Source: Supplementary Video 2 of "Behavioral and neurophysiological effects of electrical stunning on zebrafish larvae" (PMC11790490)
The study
The authors test electric fields of different type, strength and duration as a way to euthanize 4-day-old zebrafish larvae, and examine behavior and, in separate experiments, brain activity by calcium imaging.

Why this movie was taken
It is part of the high-speed analysis of tail movement. A single 4 dpf larva (nacre +/−, no fluorescent marker) is embedded in agarose in the exposure chamber, with the agarose around the tail removed so that the tail can move. It is one greyscale view. The recording was made at 500 Hz for about 10 s; the file holds 5,000 frames. The electric field is sinusoidal AC, 60 Hz, 50 V/cm, set for 32 s, so it outlasts the movie. Methods place its onset about 1 s after recording starts; a red "exposure" label is printed in the last frame. The printed clock runs from 0.00 to 9.97 s. Scale bar 1 mm.

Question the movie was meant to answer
How does the tail move without and with the field, and are any movements during exposure active swimming or not?

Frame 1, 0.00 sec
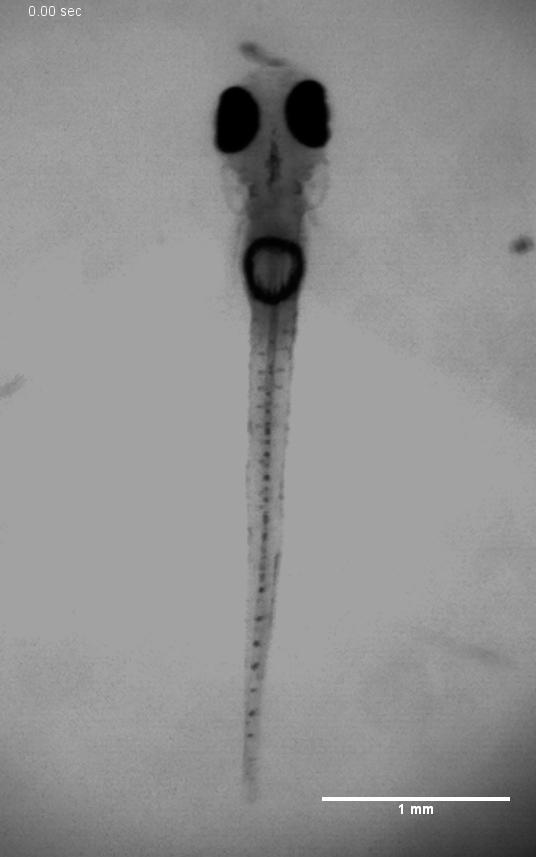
This 4-day-old zebrafish larva has a working swimming system: brainstem neurons start a bout, and spinal circuits turn that command into alternating activation of left and right motor neurons. The segmented muscle blocks flanking the notochord then contract in sequence from head to tail, so in free larvae a bout appears as a travelling, side-to-side wave lasting a fraction of a second, separated by rests. Here agarose holds the head and trunk, leaving the tail free to report motor output.

The experiment asks what a 60 Hz alternating field does to this chain. It could excite sensory or central neurons and trigger swimming, or depolarize motor axons and muscle directly, forcing both sides to contract together and stiffen the tail. The movie gives a new image only every 18 ms (about 56 per second), slightly more than one field cycle, so single 60 Hz cycles cannot be followed; a movement locked to the field would appear as a slow rhythm of about 4.4 per second.

By the stated timing, the field is still off. The larva appears to be at rest: its slender body, about 3.9 mm long, is nearly straight, with only a gentle bend toward the tail tip and no swimming wave or tight coil. Its pigmented eyes, midline melanophores and probably inflated swim bladder, the dark-rimmed structure behind the head, fit a normally developed larva. One frame cannot show heartbeat, responsiveness or stillness over time.

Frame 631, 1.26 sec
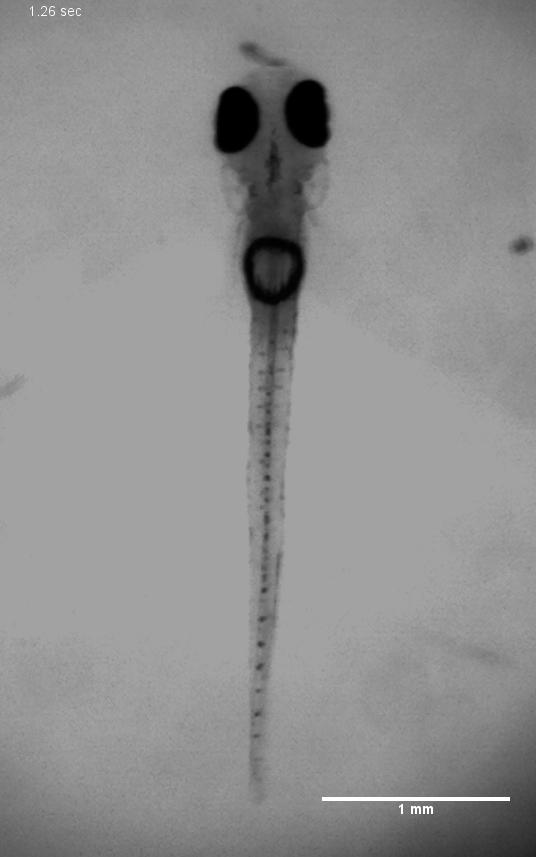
The larva swims on its own motor drive, probably in a spontaneous bout. Its tail holds still until about 0.50 s, then beats from side to side for roughly 0.65 s, growing to several tenths of a millimetre of swing at the tip, before coming to rest nearly straight by about 1.2 s. The two sides' muscle blocks must therefore be taking turns, as expected from spinal circuits that inhibit one side while the other fires.

The beat repeats at about 21 per second as sampled, and each bend reaches the front of the tail first and the tip about three quarters of a cycle later. This head-to-tail order supports a true swimming wave at that rate: a faster, folded rate such as 35 per second would appear to run tail to head. Other 4-day-old larvae beat mainly at 20–40 Hz with the largest bends far caudally (PMC7029186). Here too bending is strongest caudally while the front trunk barely moves, which suggests gentle swimming rather than a whole-body escape bend.

The bout begins half a second before the nominal 1 s onset and no exposure label is visible yet, so it probably represents field-free behaviour.

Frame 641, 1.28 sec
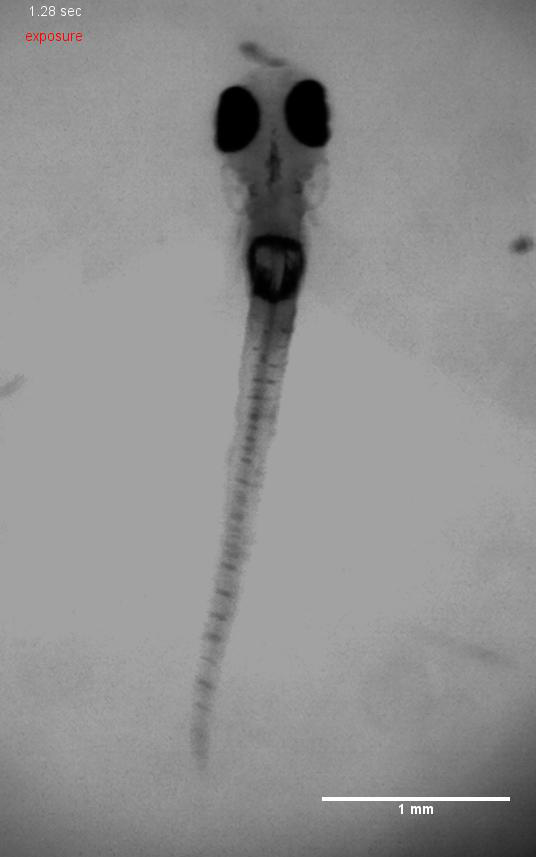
The field has just come on, and within one 18 ms step the larva's axial muscle responds. The whole tail swings about 0.3 mm to one side at its tip, pivoting just behind the swim bladder instead of bending mainly in its caudal half as in the earlier bout. Midline melanophores smear sideways into short bars, so the tail is moving fast even within this single image. The swim bladder also narrows and its outline changes, and the tail looks about 5% shorter, which probably reflects trunk muscle contracting on both sides, though roll or tilt could contribute.

Nearly simultaneous recruitment along the body suggests that the field directly excites motor axons or muscle. A startle command through the Mauthner cells could also act this quickly, but the tail stays fairly straight with no C-bend. One image cannot settle this.

The label places onset between 1.26 and 1.28 s, so the earlier bout was field-free.

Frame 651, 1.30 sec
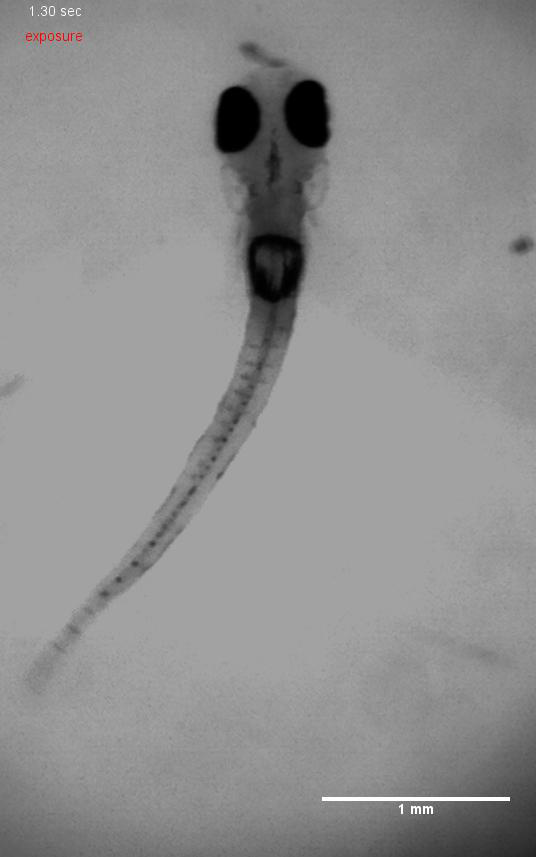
The larva's axial muscle now pulls harder on one side: within 18 ms the tail tip travels about 1 mm farther in the same direction, and the tail axis swings from roughly 10° to almost 35° off the body line. Bending is concentrated just behind the swim bladder, while the embedded head stays still. Melanophores along the mid-tail are now sharp dots, so that region has slowed, perhaps near a turning point, whereas those at the tip are still smeared crosswise. The tip's slight counter-curve could be water drag on a passive tail or a wave travelling tailward.

Equal contraction of both sides would stiffen the tail without bending it, so recruitment must be asymmetric. This weakens my earlier argument against a startle command, because a broad one-sided bend has now developed. Field pulses can contract zebrafish muscle directly, even in mutants without working acetylcholine receptors, but those contractions moved the tail only about 0.17 mm, against more than 1 mm when the nervous system took part (PMC4121177). That stimulus was different, so direct, uneven excitation of motor axons or muscle remains possible. The interval spans about 1.1 field cycles, so unseen reversals cannot be excluded.

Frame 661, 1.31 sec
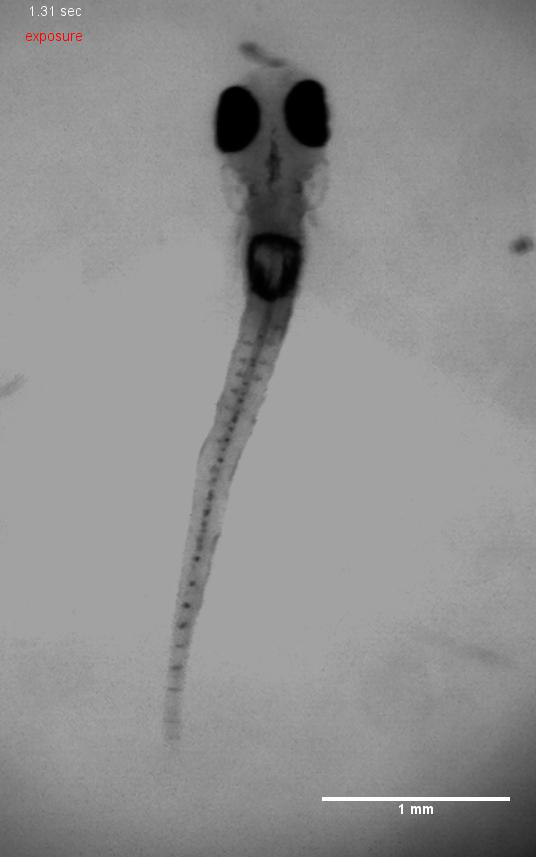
The larva's bend reverses partway within about 20 ms: the tail tip swings about 0.8 mm back toward the midline, while the axis from trunk to tip drops from about 35° to 13°. The trunk behind the swim bladder keeps its tilt, but the caudal half now curves the other way, making a shallow S. The rostral muscle blocks are probably still contracted on the first side, while caudal muscle relaxes or the opposite side takes over.

In a swimming wave or startle counterbend, the rostral trunk would normally reverse first, so this shape offers weak evidence against active swimming. Larval swimming can still reverse this quickly, and elastic recoil or a missed cycle remains possible. If the tail is already swinging outward again, drag alone could make its tip lag toward the midline.

The tip melanophores remain smeared crosswise, so the tail is still moving. It still looks slightly shorter than at rest, consistent with bilateral contraction underlying the uneven bending.

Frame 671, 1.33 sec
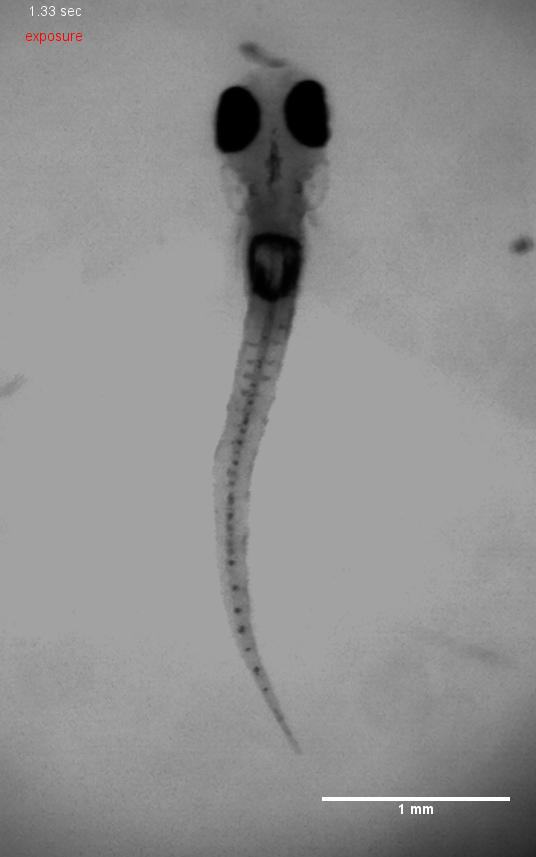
The larva's caudal muscle now bends the tail strongly to the opposite side, while the trunk keeps a weaker bend to the first side. In about 20 ms the tip swings roughly 0.7 mm farther in the direction of the previous step and crosses the midline, with the last part of the tail angled about 25° the other way. Passive recoil should be heavily damped by water at this body size, so active contraction of caudal muscle on the new side is the likelier driver.

The tip melanophores, smeared before, are now sharp dots, so the tail has slowed, probably near a turning point. This continued swing makes drag on an outward-moving tail a less likely cause of the earlier S shape.

The opposite curve deepens roughly where it first appeared, with no new bend arriving from the trunk. That leans toward regionally uneven field excitation over a travelling swim wave, but about 1.1 field cycles pass unseen between images, so neither is excluded.

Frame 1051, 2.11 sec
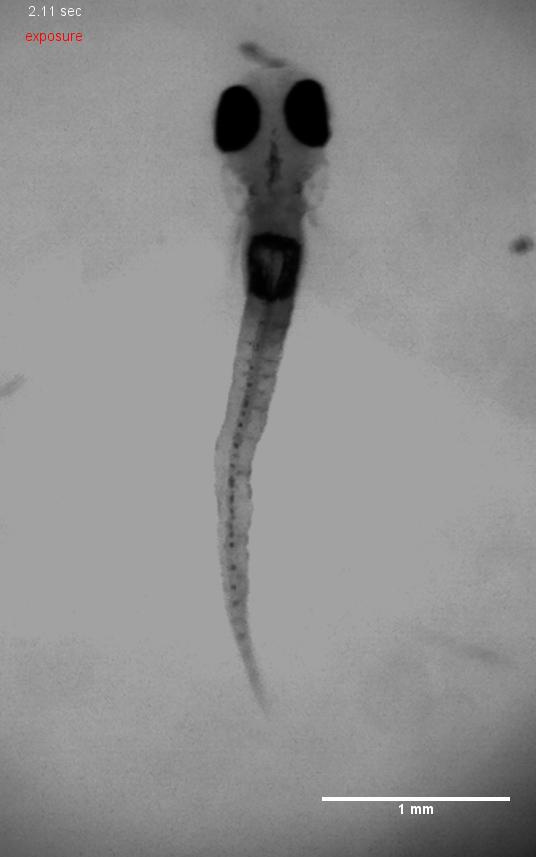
The larva's axial muscle goes into a sustained contraction, probably a near-fused tetanus driven by the 60 Hz field, in place of rhythmic swimming. The trunk keeps its bend to the first side and the caudal half keeps the opposite curve throughout. The sharp dots at 1.33 s, which I read as a turning point, more likely marked the tail settling into this held posture.

The tail also shortens until about 1.9 s, to roughly 20% below its resting length, and does so unevenly. Melanophores on the front tail are already about 12–13% closer together by 1.4 s and level off near 15%, whereas those on the caudal tail close up by more than a third. Creases and scalloped edges appear along the flank, as expected if muscle blocks on both sides compress the body. The extra caudal shortening is probably largely foreshortening, because the tip also blurs and fades as if curling out of the focal plane; that curl would itself mean unequal pull of dorsal and ventral muscle.

A swim wave would not hold this S, so regionally uneven excitation of motor axons or muscle now looks likelier, though widely spaced samples could miss brief beats. By 2.11 s the caudal curve eases and a little length returns, while most of the shortening remains: probably a shift in left–right balance or early fatigue, not release.

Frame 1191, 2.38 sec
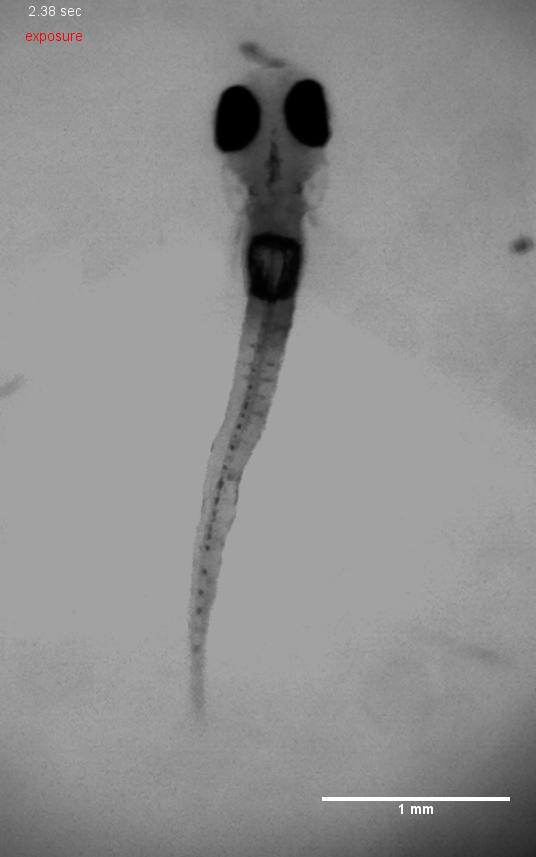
The larva's axial muscle stays contracted, but tension is starting to fall and the left–right balance along the tail shifts toward the first side. From 2.11 to 2.20 s the caudal curve persists. By 2.23 s the mid-tail has tilted farther toward the first side, leaving the opposite bend concentrated near the tip, and by 2.34 s the tail is nearly straight along that tilted line. A slight curve returns at 2.38 s, with the tip about 0.35 mm from its starting position.

The bend therefore appears to shift tailward over roughly 0.1–0.2 s, slower than a typical larval swim wave. This could be segments changing force one after another within a partly fused contraction, or a faster, field-locked movement slowed by the sampling.

The creases and scalloped flank remain, but the tail gives back nearly a third of the shortening present at 2.11 s, measured between melanophores in every part of the tail. Some muscle force is therefore probably being lost already, by fatigue or failing excitation, with the caudal tail also coming back toward the focal plane. There is no general release: the tail is still about 14% shorter than at rest.

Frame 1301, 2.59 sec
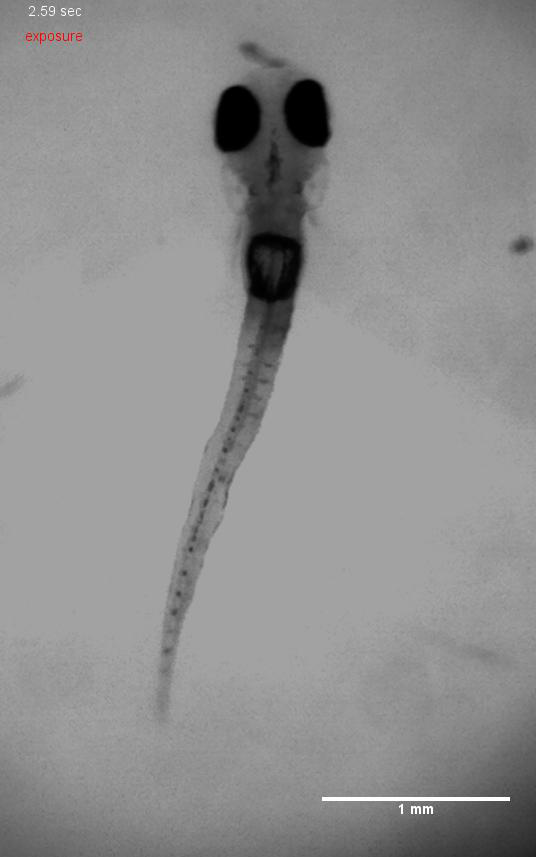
The larva's axial muscle stays strongly contracted, but the caudal tail repeats its earlier bending pattern. At 2.41 s the caudal third curves toward the second side. By 2.45–2.48 s this bend has shifted to near the tip, at 2.52–2.56 s the tail is almost straight along its tilted line, and by 2.59 s a shallow curve is returning. The tip swings about 0.3 mm to and fro on top of a continuing move toward the first side. The trunk keeps its bend, the creases remain, and the tail is still about 12% short.

This recurrence, just over 0.2 s after the last straight posture, favours a fast rhythm seen slowly over a real slow drift: with images 18 ms apart, a 60 Hz movement would reappear every 0.225 s. Melanophore spacing shrinks and grows in the same rhythm, so the caudal muscle is probably twitching once per field cycle on top of partly fused tension. A swim rhythm could alias too, and the field might also tug passively on the tail, but the held trunk bend and sustained shortening favour field-driven contraction.

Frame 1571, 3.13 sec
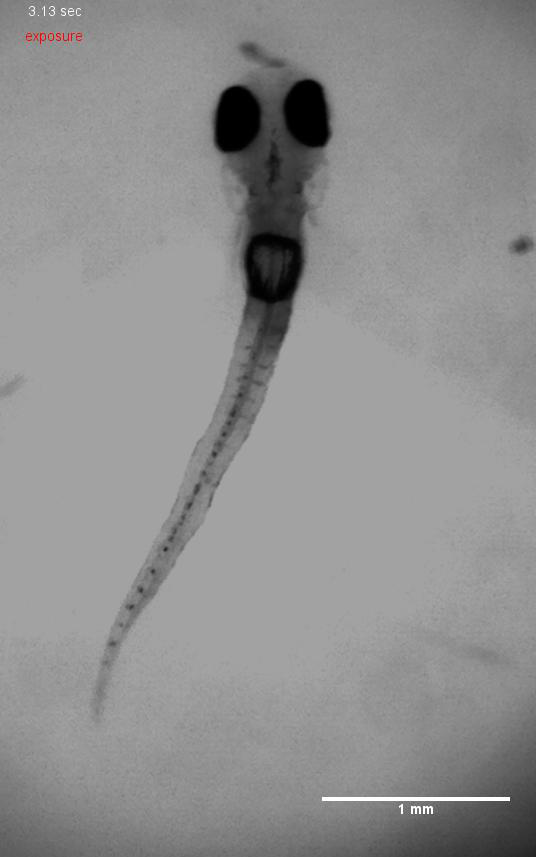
The larva's axial muscle remains active under the field, but bilateral contraction is weakening, and unevenly. From bladder to tip the tail regains about 4–5% of its length, while the mid-tail creases and scalloped flank become shallower. Because this length and surface relief change together, partial loss of muscle force is more likely than tilt alone, so the fatigue idea gains support. Depolarization block or failing neuromuscular transmission could look the same.

Meanwhile the tail swings farther toward the first side: its axis goes from about 16° to 25° off the body line, carrying the mid-tail about 0.13 mm and the tip about 0.35 mm, as if muscle opposing that bend were losing tension faster. On top of this shift, the caudal tip still alternates: hooked at 2.68 and 2.86 s, straighter at 2.77 and 2.95 s, then gently curved again by 3.13 s. This spacing again fits one twitch per 60 Hz cycle seen slowly, and the swing is shrinking. The front trunk keeps its bend throughout, so nothing here resembles a head-to-tail swim wave.

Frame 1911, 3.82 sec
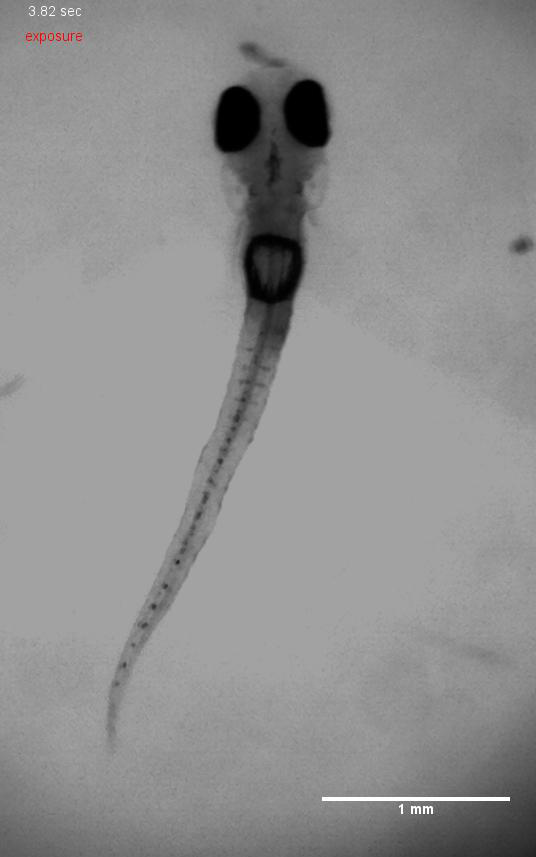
The larva's axial muscle keeps losing bilateral tension while the field stays on. From bladder to tip the tail gains another 4–5% in length, bringing the body close to its resting 3.9 mm. The caudal melanophores spread about 6% farther apart, so this is more than a tip coming back into focus. The mid-tail holds its offset until about 3.47 s, then drifts roughly 0.1 mm back toward the midline, so the bending muscle on the first side is probably weakening too. That revises my earlier suggestion that mainly its opponent was failing. Fatigue, transmission failure and depolarization block remain indistinguishable.

Contraction is not gone: the trunk bend persists, with faint scalloping. The tip still alternates, hooked at 3.37, 3.60 and 3.82 s and straighter at 3.26, 3.47 and 3.71 s. Since about 2 s it has repeated at close to 4.4 per second, just where sampling every 18 ms would place a 60 Hz movement, and it is smaller than a second ago. Muscle twitching once per field cycle explains this far better than a variable, self-ending swim bout, though a true slow rhythm cannot be formally excluded.

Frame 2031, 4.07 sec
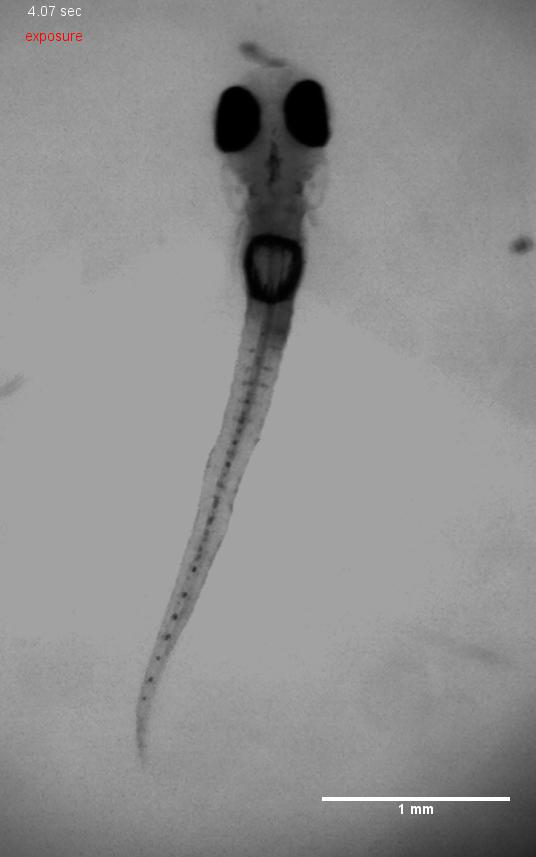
The larva's tail is losing its one-sided bend, probably because muscle on the first side pulls less and the elastic body recoils toward straight. The line from swim bladder to tip swings from about 20° to 16° off the body axis, and the tip moves about 0.16 mm toward the midline. The mid-tail drifts the same way at every sampled moment, slightly faster toward the end, continuing the return that began after about 3.47 s.

Tail length and melanophore spacing barely change, so the earlier lengthening has levelled off. Much of the bilateral shortening had therefore gone by 3.82 s, and what now changes is mainly left–right balance; stronger pull from the second side could also contribute.

Field-driven activity probably persists: the trunk remains bent, the flank keeps a shallow bulge, and the caudal hook eases by 3.91 s, returns by 3.98 s and relaxes slightly by 4.07 s. The mid-tail does not share this alternation, so no swim wave is evident, although aliasing still hides the true rate.

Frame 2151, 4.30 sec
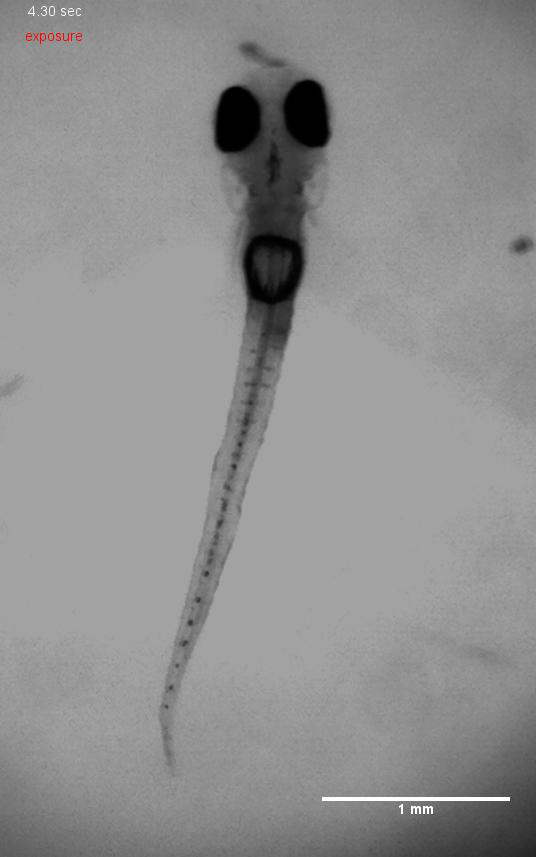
The larva's tail keeps unbending, at about the same average rate as before. Muscle on the first side is probably still losing force, letting the elastic notochord and skin bring the tail back toward the midline. The line from swim bladder to tip falls from about 16° to 12° off the body axis, and the mid-tail drifts steadily toward the midline by about 0.07 mm. Tail length changes by only about 1%, so this again reflects left–right balance more than further bilateral lengthening.

The caudal tail moves differently: most of its shift is over by about 4.21 s. Its broad curve has straightened by 4.14 s, then a sharp bend toward the second side forms near the tip and persists through 4.30 s. The tip leads the tail's return; drag would make it lag, so local muscle activity on the second side is likelier. This tailward displacement of the bend keeps the timing of earlier cycles, so twitching in step with the field probably continues with a smaller swing. Persisting trunk bend and flank bulges suggest that field-driven tension remains, without a clear swim wave.

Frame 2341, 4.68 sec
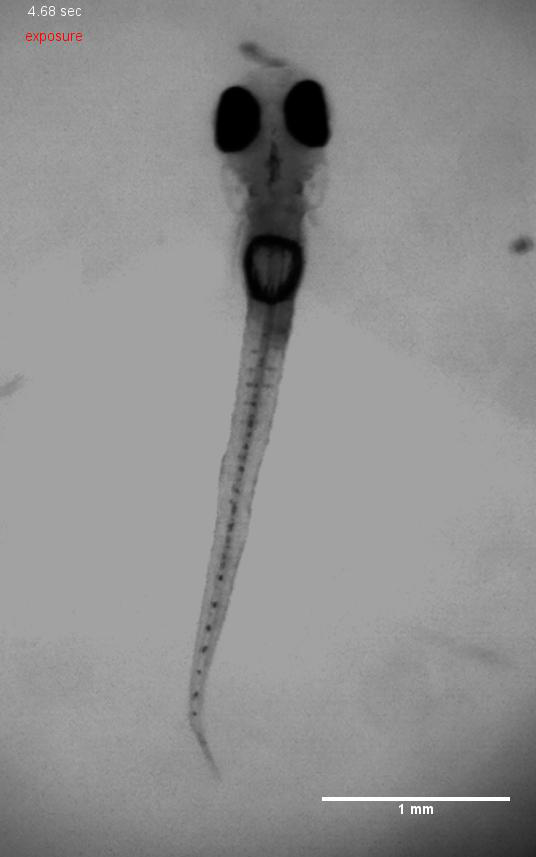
The larva's tail keeps recoiling toward its resting line, probably because muscle on the first side is still losing its hold. The swim bladder-to-tip line falls from about 12° to 6° off the body axis, and the mid-tail moves roughly 0.08 mm toward the midline, a little in the same direction at each sampled moment. Tail length barely changes, so bilateral tension is not obviously falling further.

The tip behaves differently. Its bend toward the second side tightens overall, from just under 30° to about 34–37° relative to the tail before it, but it eases and sharpens by several degrees on the way, at the same apparent rhythm of about 4.4 per second. The swing is now only about 0.015 mm either way, several times smaller than two seconds ago. The terminal muscle therefore probably holds a steady pull on the second side, with weakening twitches in step with the field on top. A locally stiffened bend is also possible. Either way, this is not a travelling swim wave. The persistent mid-tail flank bulge suggests that some segments stay contracted, so the muscle is not fully released.

